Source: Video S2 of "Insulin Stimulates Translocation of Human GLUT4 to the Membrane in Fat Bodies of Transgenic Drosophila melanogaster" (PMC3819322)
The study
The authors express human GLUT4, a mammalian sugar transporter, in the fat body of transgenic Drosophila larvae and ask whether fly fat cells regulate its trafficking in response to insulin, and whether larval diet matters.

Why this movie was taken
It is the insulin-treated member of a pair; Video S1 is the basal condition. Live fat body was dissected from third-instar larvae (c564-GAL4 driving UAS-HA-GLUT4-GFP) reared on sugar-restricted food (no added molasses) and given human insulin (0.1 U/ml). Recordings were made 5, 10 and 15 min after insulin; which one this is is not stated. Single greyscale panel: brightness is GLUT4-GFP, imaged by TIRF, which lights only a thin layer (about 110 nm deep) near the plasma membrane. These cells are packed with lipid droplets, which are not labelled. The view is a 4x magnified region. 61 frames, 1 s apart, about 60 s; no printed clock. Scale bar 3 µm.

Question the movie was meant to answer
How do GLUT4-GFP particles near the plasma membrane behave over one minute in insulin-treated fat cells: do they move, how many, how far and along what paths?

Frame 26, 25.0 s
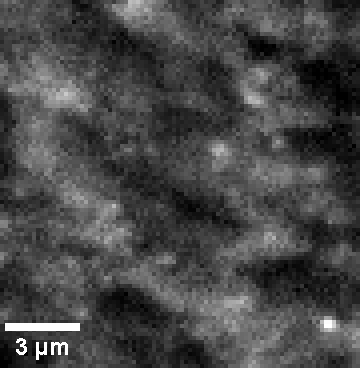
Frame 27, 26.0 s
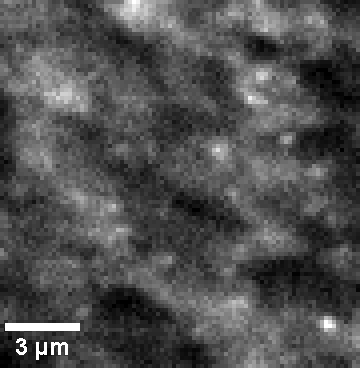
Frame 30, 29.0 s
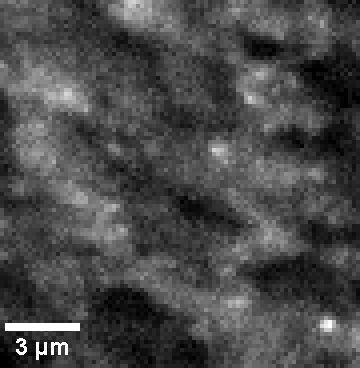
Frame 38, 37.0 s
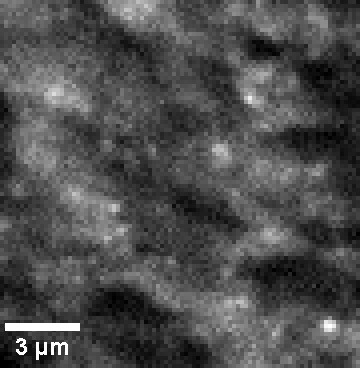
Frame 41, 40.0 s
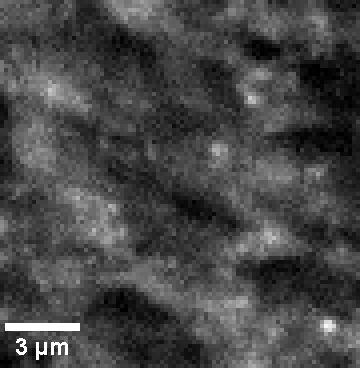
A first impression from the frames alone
Slow leftward creep followed by a fast rightward run over the same cortex. Seen: between about 20 and 41 s a faint GLUT4 spot appears to shift steadily leftward and slightly upward by about 1 µm (roughly 0.05 µm/s). From 42 s a spot at its end point runs back to the right at about 0.4 µm/s. The earlier notes treated this particle as wandering and then waiting. Inference: two transport modes with very different speeds may act on one vesicle, for example slow drag by cortical actin or a sliding microtubule and then fast motor transport. A losing tug-of-war that suddenly resolves would also fit. A persistent faint spot about 3.8 µm left of the central particle makes identity uncertain.

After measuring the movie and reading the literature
Sugar-transporter spot creeps left, then darts right
In one insulin-treated fly fat cell, a single GLUT4 spot sat still for about 6 s, crept about 0.4 µm left over 7-8 s, then ran back and on for over 3 µm at roughly seven times the speed; this was seen once, and what moved it was not tested.

Untested first: no filament, motor or drug was imaged, so the cause of either movement cannot be settled here, and the full sequence was seen in one particle only.

GLUT4 vesicles in fat cells are held near the membrane, carried along tracks and released. The first reader proposed that one vesicle used two transport modes: a slow leftward drag, then a fast rightward run over the same cortex.

The core of that is in the pixels. After subtracting fixed spots, a kymograph shows one bright line that stands still, leans slowly left, and turns at about 42 s into a fast rightward line. Sub-pixel fits give a pause at 28-34 s, a creep at 34-41 s (0.061 µm/s, about 0.4 µm), and a run at 42-50 s (0.42 µm/s, about 3.5 µm). The endpoint empties as the run starts, so this is very probably one particle. The first reader's own refutation, fixed spots flickering in turn, fails: the data favour one moving spot by far more than any of 200 flicker simulations. A random walk, even with the best window chosen, does this in at most 0.9% of runs.

The description needs correcting. Between 20 and 27 s two spots are often resolved and then merge, and another particle runs right from the same place at 28-32 s. The unambiguous creep is shorter than claimed and follows a real stop.

The creep axis (21°) resembles the path by which a particle entered at 1-5 s (22°), and the corridor carries fast traffic both ways. I therefore prefer a vesicle slipping back along a used track until one motor wins (0.45). Against this, the run axis differs by about 10°, and a neighbouring spot also drifts slowly, in another direction. A sliding or bending microtubule, as seen in adipocytes, or actin drag remains possible.

Another particle here drifts at about 0.05 µm/s after a fast run. The one basal movie shows no such sequence, though injected creeps were found there in 12 of 12 trials. One field per condition cannot tie this to insulin.

The source paper counts mobile particles and shows a shared linear path, but the text passages and Figs 1-3 give no speeds, reversals or slow phase. Pauses, reversals and tug-of-war are known for vesicles, as are velocity and direction changes of GLUT4/IRAP vesicles. What remains is one clean measured example of known behaviour in a new cell type.

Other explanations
1. The track itself slides or bends and carries the vesicle until a motor engages (about 0.25). For: microtubules glide, slide and are displaced near the membrane in 3T3-L1 adipocytes; another S2 particle follows a smooth arc; the neighbour at x 38 drifts slowly too. Against: that neighbour does not move left with the creep at 34-41 s; it moves the opposite way in y.
2. Slow actin/myosin drag or cortical flow of a tethered vesicle (about 0.2). For: speed plausible. Against: no common flow, as nearby patches and the neighbour do not move left. Not excluded without actin imaging.
3. A lipid droplet pressing up and pushing the spot (about 0.05). For: a dark hole beside the spot darkens (about 65-75 at 18-27 s, about 50 at 32-40 s), and Fig. 1I shows GLUT4 networks round droplets. Against: the hole is about as dark by 28-31 s, when the spot is still.
4. Two particles exchanged at the turn (about 0.05). Against: endpoint empties, no second spot. For: noisy flux drop at the run.
5. Flicker of fixed spots, drift or noise: rejected for 34-41 s, not for 20-27 s.

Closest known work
Nearest: PMC3423385 (opened): 3T3-L1 adipocytes by TIRF. Same: GLUT4/IRAP vesicles that change velocity and direction repeatedly, and microtubules that glide, slide and are displaced near the membrane. Differs: mammalian cells; no pause, slow creep and opposite fast run described in the passages read. What is left as new is one measured example of that sequence for GLUT4 in a fly fat cell.
PMC10662051 (passages): purified dynein and kinesin-3 on vesicles give runs, pauses and reversals; pauses (below 0.2 µm/s) fit tug-of-war. In vitro, no GLUT4.
PMC12937800 (passages): pauses in cells are active motor states, described as diffusive, not directed creep.
PMC4195697 (passages): insulin granules switch among stationary, diffusive and directed (about 1.2 µm/s) states; no slow directed class.
PMC10171867 (passages): GLUT4 in muscle needs microtubules for long-range movement.
PMC8896832, PMC13015778 (abstracts only): cargo moving with moving microtubules, including Drosophila ovary.
PMC2582182 (my terms gave no match) and PMC4131108 (no comparable speed found): no usable comparison.

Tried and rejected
Single-particle track for 20-27 s: two spots present, so rejected. First run tracker locked onto the spot at x 38 and was replaced by background-subtracted peaks. Flicker, drift and random walk tested, with window choice and simulated controls, and rejected for the 34-41 s creep. My earlier statement that the neighbour at x 38 stays still was withdrawn: it drifts in y. Sideways drag across the entry path is not favoured but not excluded. Aperture flux was too noisy to test fission. Other S2 slow tracks are mostly curved, stop-and-go or mixed with faster segments and were not counted as repeats.

